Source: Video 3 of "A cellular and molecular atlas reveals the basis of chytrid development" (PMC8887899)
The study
The authors combine volume electron microscopy, transcriptomics, lipid analysis and live-cell fluorescence imaging to describe the cell biology of the life cycle of the chytrid fungus Rhizoclosmatium globosum (strain JEL800).

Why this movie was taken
It is part of the description of storage lipids during normal development; no drug or mutant is involved. Zoospores were settled in a glass-bottom dish, covered with growth medium containing dyes, and filmed by widefield microscopy (63x oil objective, about 22 °C). Red is Nile red (neutral lipid); cyan is calcofluor white (chitin, cell wall). Magenta circles are software marks on automatically detected lipid globules; yellow lines are the software track of the initial globule. Circles and lines are overlays, not stain, and the authors treat the tracking as qualitative only. Lipid images are maximum projections of 50 µm z-stacks (2 µm steps), given in the methods as every 10 min for 14 h. Single panel; printed clock is HH:MM, from 00:30 to 14:30 in the usable frames. Scale bar 10 µm.

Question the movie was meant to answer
What happens to the zoospore's initial lipid globule, and to lipid globules generally, as the cell develops?

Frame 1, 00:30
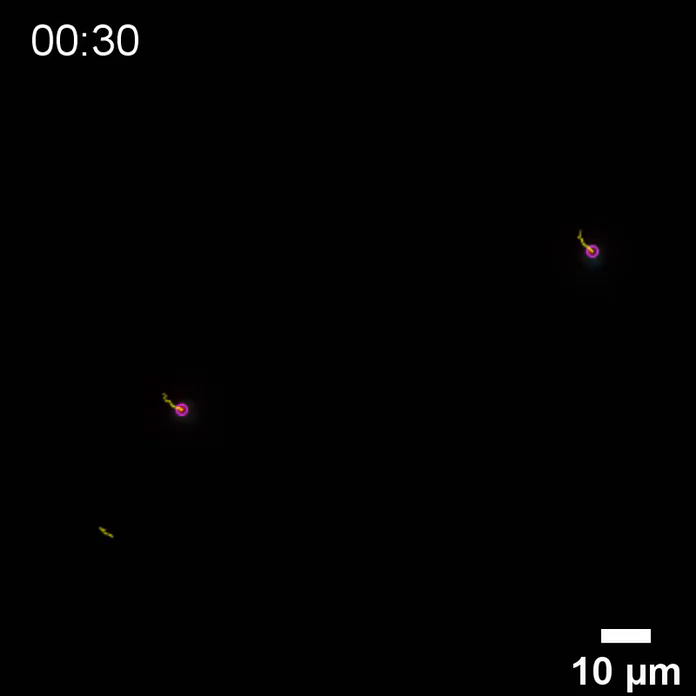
Rhizoclosmatium globosum disperses as a swimming, wall-less zoospore that does not feed and carries its fuel as stored neutral lipid. In chytrid zoospores generally, this lipid is packed into one prominent globule pressed against microbodies and mitochondria, an arrangement suited to breaking down fatty acids for energy and carbon. After settling, the cell normally retracts its flagellum, builds a chitin wall, sends out rhizoids to feed, and enlarges into a multinucleate sporangium that finally cleaves into new zoospores. Nile red follows the lipid reserve and calcofluor white follows the chitin, so the movie asks whether the inherited globule is spent, broken up or retained as the cell grows, and when new lipid appears.

At 00:30 the cells are at the very start of this programme. Two cells each hold a single detected Nile red globule, consistent with the reserve brought by the zoospore. Calcofluor signal is only a faint haze beside each globule, so the young wall probably has little stainable chitin yet, and no rhizoids are visible. A third site has a track but neither lipid nor chitin signal, so probably no cell has settled there yet. The tracks include later positions, and so do not show that the globules have already moved.

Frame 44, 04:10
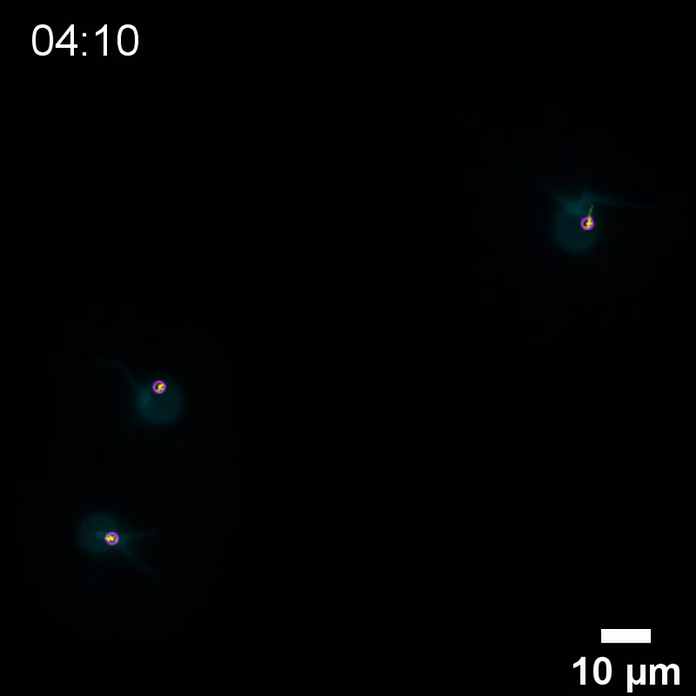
The settled cells have become walled, rooted thalli while each still holds a single inherited lipid globule. The third cell joins late: its globule first appears at 00:50, at a site with no lipid or chitin signal before, so a zoospore probably settled there then. Calcofluor haze strengthens beside the globules, the first short rhizoids show at about 02:00–02:40, and by 03:00 the haze resolves into rounded cell bodies. By 04:10 the bodies are roughly 8–9 µm across and some rhizoids reach 10 µm or more, so the cells are laying down chitin both around the body and along the rhizoids, which probably begin taking up nutrients.

Growth has not yet broken the reserve into several detected globules, nor has new lipid been detected. The globule sits off-centre, at the rhizoid base in one cell and nearer the edge of the body in the others. It shifted several micrometres, mostly early, perhaps carried by the enlarging cell. Some lipid may already be spent, but the marks hide globule size.

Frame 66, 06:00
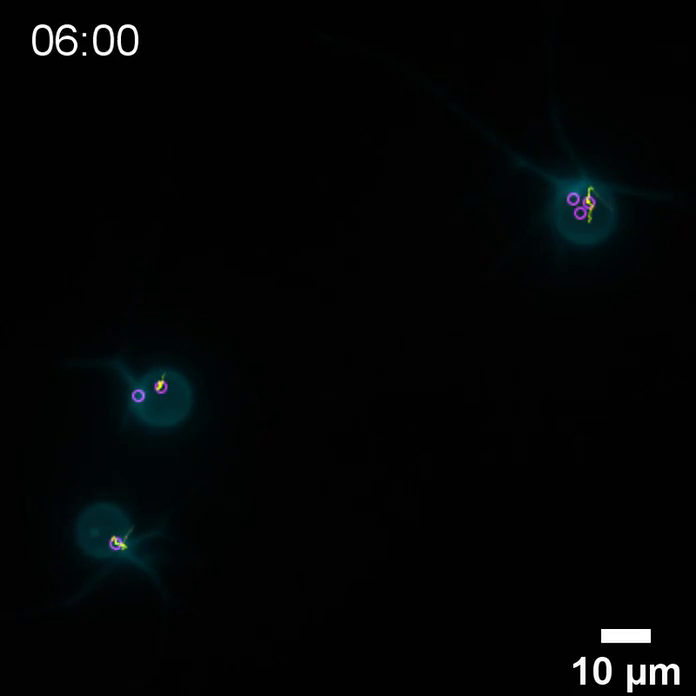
The thalli are now growing fast on their rhizoids, and the cell farthest from the others has begun to show more lipid than the inherited globule. The bodies widen from about 8–9 µm to 11–13 µm, a two- to threefold gain in volume, as calcofluor-stained chitin brightens. The farthest cell is the largest and shows a new rhizoid, and its longest can now be followed for about 50 µm, probably increasing the surface for nutrient uptake.

That cell first gains a second detected globule by 05:00, then fluctuates between two and three. The tracked globule persists beside the additions, and they arise several micrometres away, so new lipid made from absorbed nutrients is plausible. Fragments budding off the original, or small droplets only now crossing the detection threshold, could look the same.

The middle cell also gains a mark at its rhizoid base, at 05:10, but it vanishes at 05:20 and returns from 05:30. It sits on a calcofluor-bright spot without visible Nile red above the surrounding body, so it is more likely calcofluor bleed-through than a second globule. That cell and the lowest one probably still carry only their inherited lipid. The tracked globule's shift toward the rhizoid side is uncertain, since the body also shifts and the software could swap neighbouring globules.

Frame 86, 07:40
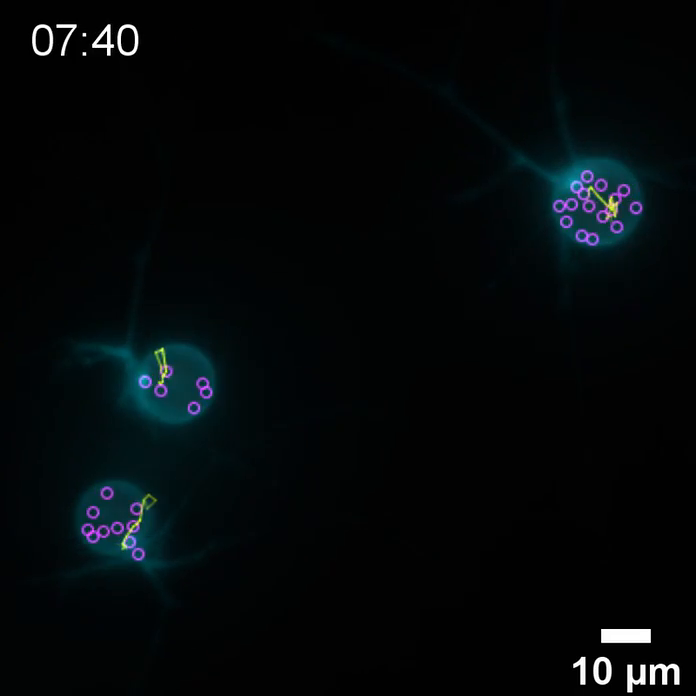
The thalli have moved from mostly carrying their inherited lipid to holding many dispersed globules while still enlarging fast. Bodies widen from about 11–13 µm to 15–18 µm, roughly 2.5-fold in volume, and calcofluor brightens, especially at the rhizoid base. The middle cell's second rhizoid, a faint stub of about 15 µm at 06:00, can now be followed for more than 30 µm.

The cell farthest from the others leads: it stays at two or three detected globules until 06:30, then climbs to about eight by 07:00 and sixteen by 07:40. The lowest cell holds one until 07:00, then goes from two to about eleven between 07:20 and 07:40. The middle cell gains a second globule inside its body at about 07:10, close to the tracked one, and reaches six. Globules appearing far from the tracked one, some opposite the rhizoids, favour new synthesis from absorbed nutrients over simple fragmentation. The abrupt jumps probably reflect many small droplets crossing the detection threshold together.

The initial globule's identity is now hard to follow in this crowd. The middle cell's rhizoid-base mark keeps flickering on its bright calcofluor spot, absent at 06:20 and 07:20, as expected of bleed-through.

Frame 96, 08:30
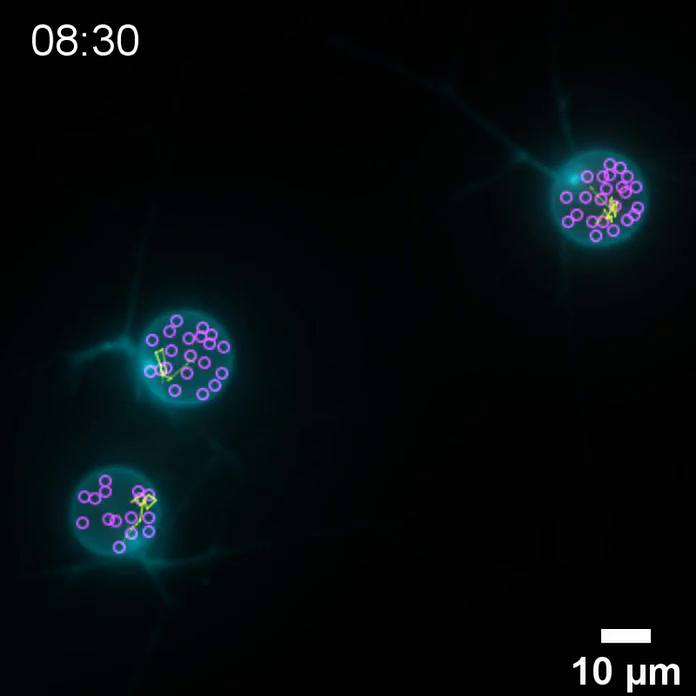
The thalli keep enlarging and filling with dispersed lipid, and the middle cell has caught up. Its detected globules rise steadily from six to about twenty and spread throughout the body. The lowest cell gains only a few, from about eleven to fifteen or so. The cell farthest from the others stays near sixteen until 08:10, then peaks near thirty at 08:20 and settles in the low twenties, so that spike is partly detection flicker.

The bodies widen from about 15–18 to 18–20 µm. The middle and lowest cells gain roughly 70–80% in volume, while the farthest, already the largest, gains only about 30% and is levelling off. More globules in a larger body fit continued lipid synthesis from absorbed nutrients, although division of existing globules could contribute. Their changing arrangement every 10 minutes suggests they move in the cytoplasm, and leaves the original globule's fate unresolved.

Calcofluor concentrates at the rhizoid bases, probably thickened chitin. In the farthest cell this spot is bright yet unmarked at 08:30, so bleed-through does not always create a false globule.

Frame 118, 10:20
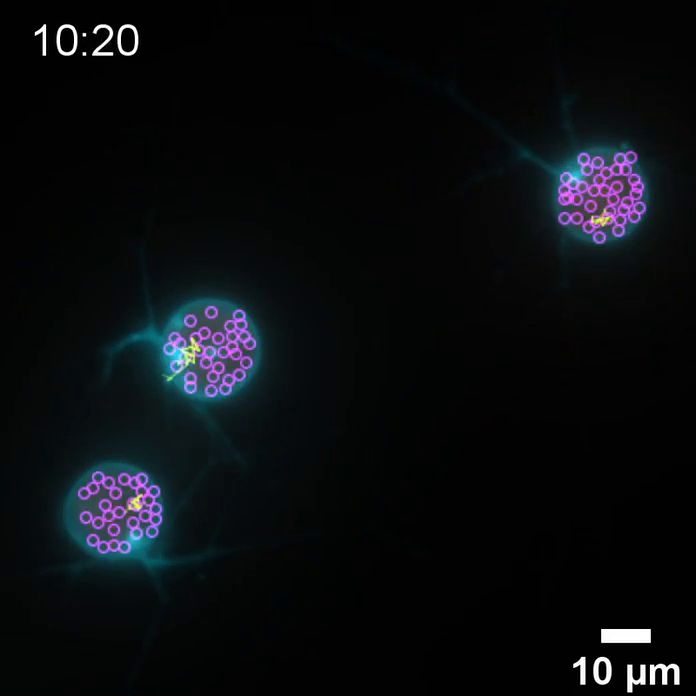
The thalli are shifting from enlargement toward filling the existing body with lipid. The farthest cell stays near 20 µm wide, yet its detected globules rise from the low twenties to nearly forty. The middle and lowest cells widen only modestly, to about 20 µm by 08:50–09:10, and then stop. The middle cell reaches about thirty globules; the lowest climbs mainly between 08:50 and 09:40, from the mid to high teens to the low thirties, then levels off.

Diffuse Nile red signal between the globules rises several-fold in all three bodies, first in the farthest cell and from about 09:00 in the other two, probably from droplets too small or out of focus to be detected. Fragmentation alone would not obviously explain this rise, so it favours net lipid synthesis, perhaps provisioning future zoospores. No cleavage is visible yet.

Between 10:00 and 10:10 a small calcofluor-positive body appears on the farthest sporangium's wall, with a detected globule beside it. A zoospore from outside the field may have settled there, since all three sporangia are still full, but an outgrowth of the wall would look similar.

Some marks still sit on bright calcofluor at the rhizoid bases and may be false. The tracked globules remain in restricted regions, but crowding makes their identity unreliable.

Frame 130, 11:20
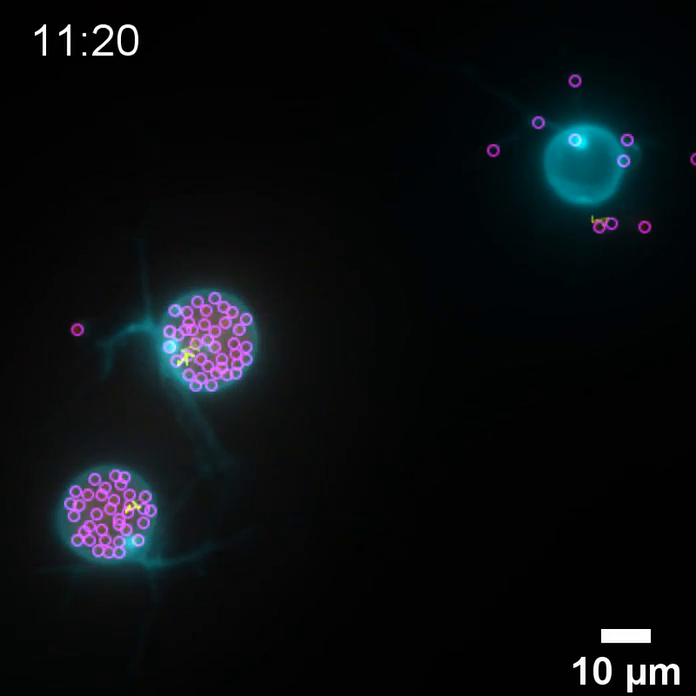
The farthest thallus has completed its cycle and, most likely, released its zoospores. Its diffuse Nile red climbs further up to 10:50, when it still holds about thirty detected globules, but it is empty of Nile red by 11:00, so discharge took less than ten minutes. Its round chitin wall stays intact and shrinks from about 19 to 16 µm, probably because internal pressure is lost. That argues against lysis, and cleavage presumably finished unseen beforehand.

A few globules with clear Nile red now lie outside the wall in changing positions, probably one per zoospore, as in the cells that began the movie. Far fewer are detected outside than the body held, so most zoospores probably swam away. Other marks that appear after emptying sit on the old rhizoids and show almost no Nile red, so they are probably calcofluor bleed-through, as is the mark on the bright rhizoid-base spot. The leftover track no longer follows the original globule, whose fate stays unresolved.

The small calcofluor-positive body on this wall, present since 10:10, outlasts the discharge.

The other two bodies stay near 20 µm wide and full. The middle one gains globules to nearly forty, and diffuse Nile red rises in both, so they are still gaining detectable lipid.

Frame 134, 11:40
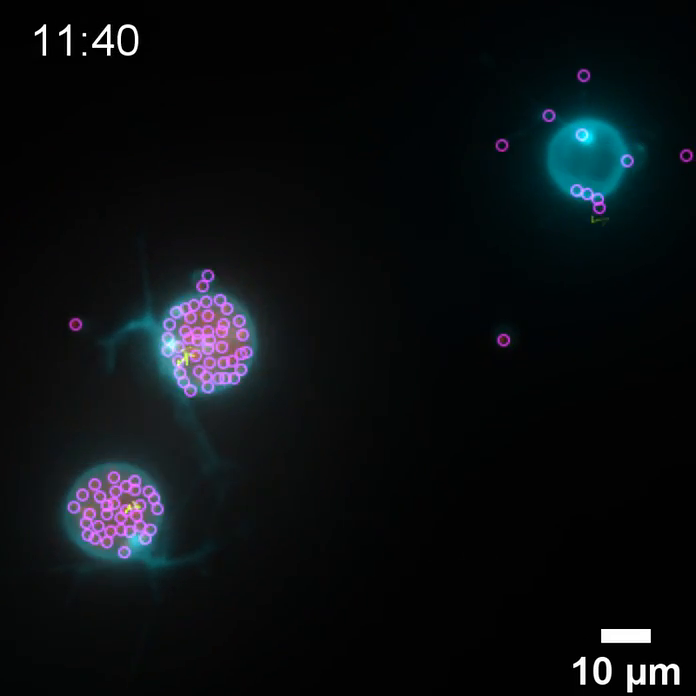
The released generation now includes cells that still swim and at least one that has probably settled, while the other two sporangia remain loaded. Three single globules, bright with Nile red, appear far from the thalli at 11:30, and one is detected there at 11:40, as expected of swimming zoospores. One beside the middle thallus barely moves, so that zoospore has probably attached. Three marks around the empty shell also hold their arrangement, but they lie along its old rhizoids and contain almost no Nile red, so they are more likely bleed-through from chitin than attached cells. Four marks in a row at the shell's edge could be several zoospores, or one moving during the z-stack.

The middle thallus holds roughly forty globules, and its diffuse Nile red rises steeply between 11:20 and 11:40, as the first sporangium's did just before it emptied. Lipid is probably still accumulating, or being rearranged as the cytoplasm prepares for release. The lowest thallus stays near 20 µm, with globule counts in the thirties and a smaller diffuse rise.

At 11:40 two globules sit just outside the middle thallus's wall, beside a faint calcofluor bulge that was absent at 11:30. This could be the start of discharge through an exit opening, but visiting zoospores would look the same, and the body has not emptied.

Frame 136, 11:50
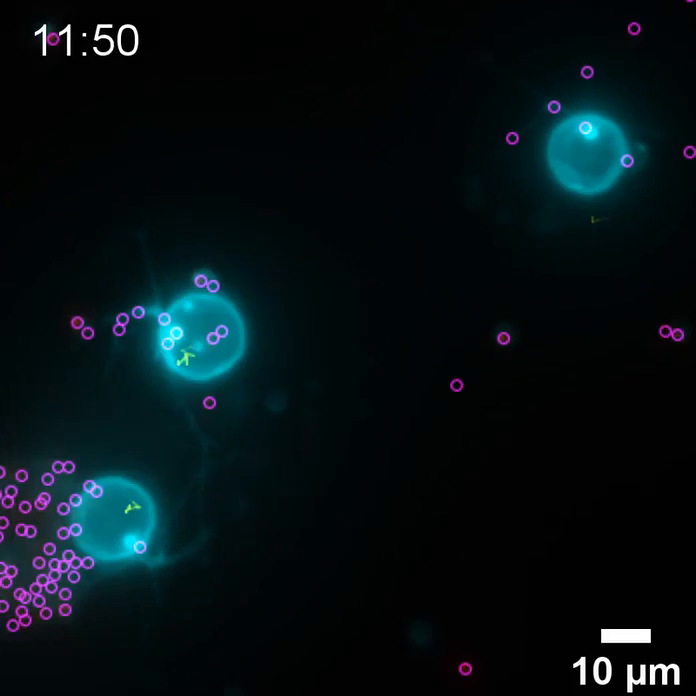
The other two thalli have now discharged, both within the same ten minutes. The lowest sporangium loses all its detected globules except the mark at its rhizoid base, and about fifty now lie just outside, fanning out from the side away from that base and running out of the field. This one-sided cloud, caught before it dispersed, suggests exit through a local opening. The same study's electron-microscope reconstruction of a mature sporangium fits this: it has a single discharge plug on the side away from the rhizoids, and lipid distributed among the cleaved zoospores. A swimmer could be marked twice during the z-stack, and others lie beyond the field, so the count is only a guide.

The middle sporangium drops from about forty globules to a few, mostly at its rhizoid base. Two deeper inside, one with some Nile red, may be stragglers. The pair beside its bulge persists, so whether the bulge is an exit remains unclear. Both shells shrink from about 20 to 16–18 µm yet stay intact, as the first did, again favouring turgor loss over lysis. Their walls brighten by about a fifth in calcofluor at the same time, as expected if the same chitin is packed into a smaller surface.

The row at the first shell's edge has gone, so those marks were probably swimmers. One bright single globule between the shells barely moves, as expected of a settled cell.

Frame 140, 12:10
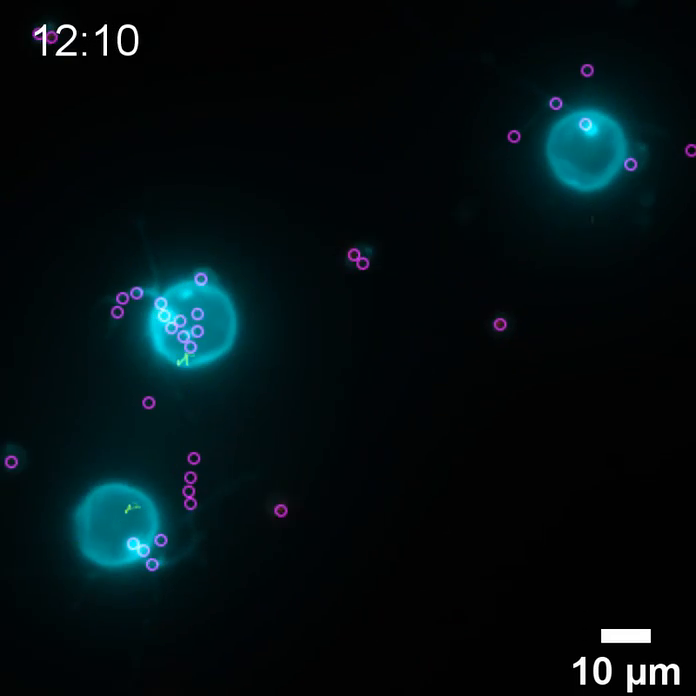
The discharged zoospores have scattered within ten minutes, leaving spent chitin shells. The cloud of about fifty globules beside the lowest shell is gone by 12:00, apart from two at its edge that are gone by 12:10, as expected if most swam away. That shell keeps its size, about 16–17 µm, and now shows a slight shoulder in its wall facing where the cloud was, possibly the exit.

A bright globule between the shells barely moves, so this zoospore has probably settled. Two newer sites, seen at 12:00 and 12:10, have faint calcofluor haze beside the lipid, which could be new wall.

The middle shell does not simply empty: its marks rise from about five to nine and keep rearranging. Several carry some Nile red at 12:00, and their changing positions fit trapped zoospores or leftover lipid. By contrast, new marks at the lowest shell's rhizoid base and along the rhizoids beside the middle shell show almost no Nile red and lie on calcofluor-stained threads, so they are probably bleed-through that was masked while the sporangia were full of lipid.

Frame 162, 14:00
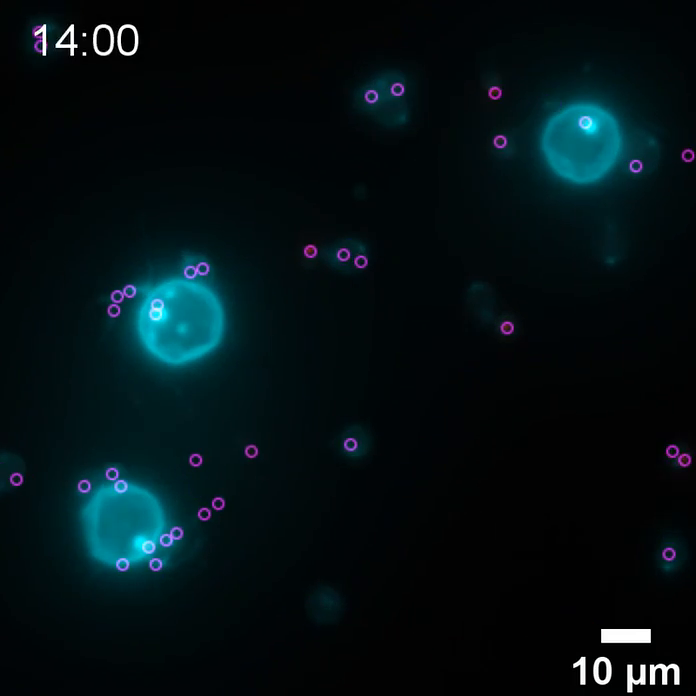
The released generation is restarting the life cycle, as settled zoospores become walled germlings. The haze seen at two sites at 12:10 brightens, and similar rounded bodies appear elsewhere from about 13:00. The clearest are roughly 6–10 µm across by 14:00, about the size their parents reached by 04:10. The body first seen on the first sporangium's wall at 10:10 is among the largest, at about 9 µm. Having kept growing beside an empty shell, it is most likely a germling that settled before any of these three sporangia discharged. A thin calcofluor-stained streak extending from beside the first shell by 13:40 is probably a new rhizoid. Several germlings hold one detected globule and some two, while one body has none, so its reserve may be spent or simply undetected.

The middle shell loses its inner marks by 12:20, keeping only those at its rhizoid base, as expected if stragglers escaped. The calcofluor bulge beside it now looks more like a separate settled cell than an exit.

Nine evenly spaced marks in a line at 13:00 are probably one swimmer caught repeatedly during the z-stack, so the earlier fifty may overcount zoospores. The shells stay empty and bright, but the old rhizoids, which began to fade after discharge, are almost untraceable by 14:00. Without living cytoplasm they may detach, collapse or be digested. The initial-globule tracks have ended.

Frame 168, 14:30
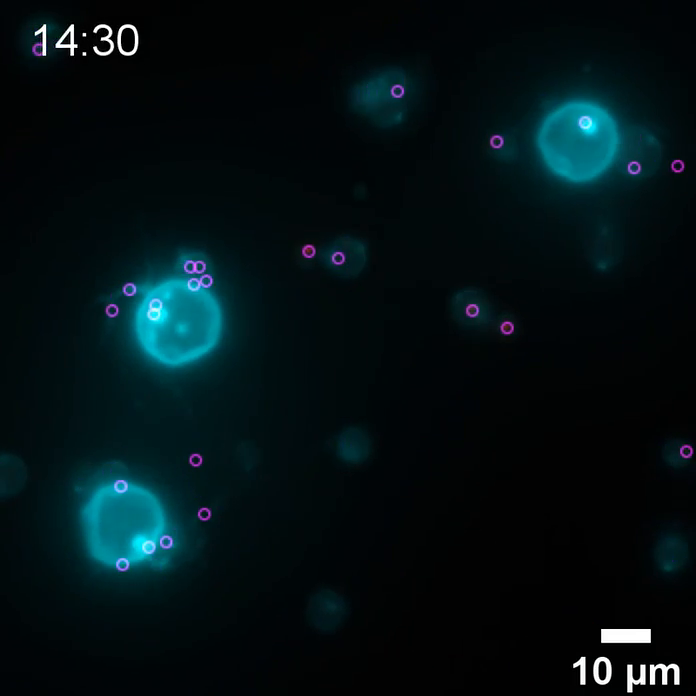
The new germlings keep building chitin walls while their inherited lipid becomes harder to detect. Calcofluor bodies grow clearer and rounder, the best defined about 7–8 µm across. Three of them, one between the shells and two near the edges of the field, lose their last detected globule by 14:20 or 14:30. Another single globule disappears by 14:20, just as faint calcofluor haze emerges at its site.

These cells are probably drawing on the reserve for energy and early growth, or dispersing it into droplets too small to detect. Several losses fall together, and one mark beside the lowest shell vanishes and returns, so a detection limit contributes. The parents also kept a detected globule at about 8 µm, so early loss is not obligatory. One germling that had lost its marks by 13:40 regains one at 14:20, showing that a missing mark does not prove exhaustion.

The cell beside the middle shell goes from two marks to four, through fragmentation, early synthesis or detection flicker, since it had three at 13:40. The empty shells stay unchanged.

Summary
*Rhizoclosmatium globosum* inherits lipid as a zoospore, builds a feeding thallus, and repackages lipid into the next generation. At 00:30 two settled cells each hold one detected globule; a third appears at 00:50. By 04:10 all three have chitin walls and rhizoids, yet still one globule each. Additional globules appear in the far cell from about 05:00 and in the other two from about 07:10–07:20, then rise steeply in bodies widening to 15–18 µm at 07:40. By about 09:10 growth stops near 20 µm, while globules go on to roughly thirty to forty and diffuse Nile red rises several-fold, probably reflecting synthesis from absorbed nutrients. Cleavage is not visible, but the far sporangium empties between 10:50 and 11:00 and the other two between 11:40 and 11:50, when about fifty marks lie beside the lowest. Intact, shrunken shells remain, and their rhizoids fade. Zoospores scatter, some settle, and haze at 12:10 becomes rounded, walled germlings by 14:00. One probable germling had already appeared on the far sporangium at 10:10, perhaps from outside the field. By 14:30 some germlings still hold one globule, while others have none detected.

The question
Partly answered. The initial globule outlasts wall and rhizoid formation, persisting as the only convincing globule until about 05:00 in the far cell and 07:10–07:20 in the others. It then joins a growing population, and crowding makes its track unreliable, so whether it is consumed, fragmented or retained stays unresolved. The general pattern is clearer: one globule, then many dispersed globules (07:40), then a full sporangium (11:20), then mostly single globules in released zoospores (11:50). Globules appearing far from the original and increasing diffuse Nile red favour net synthesis, though fragmentation could contribute. Circles hide globule size, so lipid amount was not measured. Marks on rhizoids and rhizoid bases often show no Nile red and are probably calcofluor bleed-through.

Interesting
1. Emptied walls shrink from about 19–20 to 16–18 µm, losing 25–30% of their cross-section, and stain about 20–30% more brightly. The wall may be elastically stretched by turgor that helps expel zoospores; packing the same chitin into less surface could explain the brightening, and calcofluor may also reach the inner face. In another chytrid, walled sporangia do hold turgor and shrink to about 80% of their cross-section in 500 mM sorbitol (PMC12818911). The shrinkage is clear in all three, the cause moderately likely. Test with graded osmolytes and faster imaging of wall diameter and exit.

2. A calcofluor-bright spot persists at each rhizoid base, even in empty shells, where the rhizoids join the body through a swelling, the apophysis (PMC7341943). It could be a chitin collar or plug sealing the sporangium from its rhizoids before cleavage, and the shells outlast their rhizoids. The spot is certain, its function speculative. Test with electron microscopy, a chitin-binding lectin, chitin synthase inhibition and dye passage between compartments.

3. Two neighbours discharge within the same ten minutes, although the lowest began accumulating many globules later than the far cell, which discharged about 50 minutes earlier. A shared local cue is possible, but with three cells chance is equally plausible. Test whether discharge time correlates with distance across many sporangia, and whether medium from discharging cultures advances it.

